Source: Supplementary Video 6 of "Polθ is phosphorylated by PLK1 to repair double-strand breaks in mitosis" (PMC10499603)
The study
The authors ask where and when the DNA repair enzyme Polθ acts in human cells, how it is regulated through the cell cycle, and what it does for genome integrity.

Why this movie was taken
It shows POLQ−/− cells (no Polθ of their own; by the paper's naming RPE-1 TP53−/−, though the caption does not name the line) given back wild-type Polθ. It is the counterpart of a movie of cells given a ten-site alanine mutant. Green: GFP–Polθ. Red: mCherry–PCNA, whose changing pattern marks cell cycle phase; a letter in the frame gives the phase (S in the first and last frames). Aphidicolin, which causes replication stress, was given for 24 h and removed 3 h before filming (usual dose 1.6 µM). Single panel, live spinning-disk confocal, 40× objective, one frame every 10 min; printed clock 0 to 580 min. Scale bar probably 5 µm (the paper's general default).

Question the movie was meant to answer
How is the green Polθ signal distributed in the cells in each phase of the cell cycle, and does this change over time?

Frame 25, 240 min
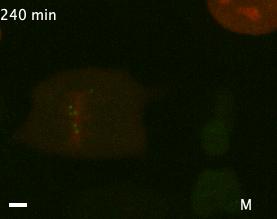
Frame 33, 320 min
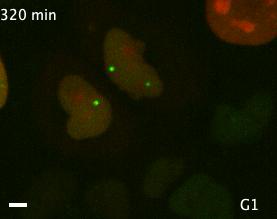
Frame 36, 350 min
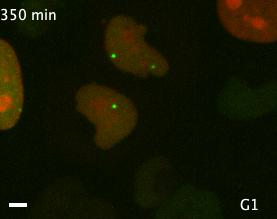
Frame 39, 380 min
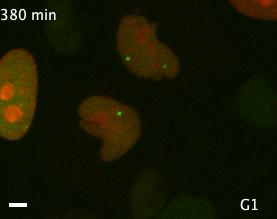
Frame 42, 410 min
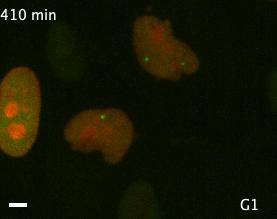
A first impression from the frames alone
The bright sister foci mirror each other on the midzone-facing sides of the daughter nuclei. Seen: at 260 min the focus of one daughter lies on the convex, sister-facing side of its crescent-shaped chromatin. At 280-330 min both bright foci sit at or near the nuclear edges that face the sister. Inference: this is where the last DNA to separate would end up, so the pair could be the two ends of a late-resolving bridge or under-replicated locus pulled apart in anaphase. That is more specific than randomly inherited damage. It is one pair, and nuclear rotation could produce the arrangement by chance.

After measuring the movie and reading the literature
Paired repair spots briefly face each other
After one stressed cell divided, each daughter nucleus held one bright spot of a DNA repair enzyme, and for about an hour both spots lay on the sides facing each other; but one began in the middle, another spot sat on the far side, and three other filmed divisions showed no such lasting pair.

The deciding tests for the first reader's idea, a bridge marker and locus FISH in many sister pairs, cannot be run on these films. What can be tested goes mostly against it.

When a cell that suffered replication stress divides, leftover damage can appear in the daughters as large repair bodies; the source paper reports these for Polθ. The first reader saw the brightest body of each daughter facing its sister and proposed two ends of a bridge pulled apart in anaphase.

The arrangement is partly real, in one sister pair. From 280 to 330 min the bright bodies score 0.81-0.87 and 0.85-0.95, where 0.5 is mid-nucleus and 1 is nearest the sister. At 260 min, however, the right body is central (0.60), and both later sit several pixels inside the edge. A third, dimmer body in the right nucleus starts on the far side (0.02 at 280 min) and reaches 0.80 by 340 min, so side is a poor record of origin. For one pair chosen by eye, chance gives such a match in 2-4% of cases from 280 min and 16% at 260 min.

Anaphase also disagrees. At 250 min all three detected foci of the right sister are in its chromatin plate; the left sister showed none. No green link joins the bodies, though a link without Polθ would not be seen.

No other movie shows a lasting facing pair: 0 of 3 with suitable divisions. A dim neighbouring pair faces in one frame. Two results run against my own reading. Pooled over five divisions, 10 of 15 bodies lie in the sister half and 6 score at least 0.8 (3 expected); this is not significant (one-sided p about 0.13, or 0.06 without the third body) but leaves room for a mild bias. And in Supplementary Video 2, one of four anaphases examined, one of three foci lies between the plates at 480 min, and at 490 min two of five trail on the midzone side, one per daughter, clear of chromatin at every threshold. They could not be followed into G1.

The paper's figures of this experiment, Extended Data 8a and 10b-d and Fig. 3f, count foci and do not plot position. Symmetric sister bodies are known for 53BP1. What is new here is small: the side of one pair, untested as to cause. My judgement is ordinary paired bodies whose facing is most likely due to nuclear reshaping and chance, about 70%.

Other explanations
1. Ends of a late-separating bridge or under-replicated locus (first reader), about 15%. For: aphidicolin; in 1 of 4 anaphases examined (Suppl. Video 2), 1 of 3 foci lies 5-6 px off chromatin between the plates at 480 min, and at 490 min 2 of 5 trail on the midzone side, one per daughter, 6-13 px off chromatin. Against: 3 of 3 detected anaphase foci of this cell are in the plate; right body central at 260 min; no Polθ link. Video 2 foci could not be followed into G1 bodies. Not tested: PICH/BLM/FANCD2, FISH.
2. General sister-side bias from telophase nuclear shape, about 8%. For: mean 0.585-0.62. Against: not significant; third main body 0.02; far-side bodies in Videos 2, 3 and 5.
3. Unrelated lesions that happened to face, about 7%. For: the unpaired third body. Against: two similarly bright bodies appear together.
4. Compression artefact: rejected for the foci, which persist and move with nuclei.

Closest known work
Nearest opened: PMC5751214 (53BP1 body review): 53BP1 bodies frequently form symmetrically in the two daughters, from the mother's replication stress, and FANCD2/FANCI mark bridge ends. Same: paired bodies after division. Differs: 53BP1; passages read say nothing on sister-facing side.
PMC10499603 (source, opened): same Polθ bodies; no position analysis. Left as new: only the side of one pair, plus Polθ foci off chromatin in one anaphase.
PMC12661054 (opened, passages): CIP2A-TOPBP1 recruits Polθ in mitosis; TOPBP1 loss raises bridges; no G1 position in passages read.
PMC5813243, PMC6226235, PMC10307639: search abstracts only; bridge rupture or clustered fragments. PMC4539992 (TopBP1 and G1 damage): tried, not in open collection.

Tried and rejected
Green link between bodies: none. Fixed edge position: rejected by depth. First segmentations of Suppl. Video 3 failed; replaced by a check. My earlier reading of 3 midzone foci in Video 2 at 480 min is narrowed to 1: the other two touch chromatin. Minor peaks in a check are chromatin texture and were not used as bodies. The pooled first-frame choice was made after seeing the data, and the Video 2 result depends on it (510 min 0.94/0.66; 500 min the brightest are 0.31/0.73). Searches in checks found no sister-facing Polθ bodies.

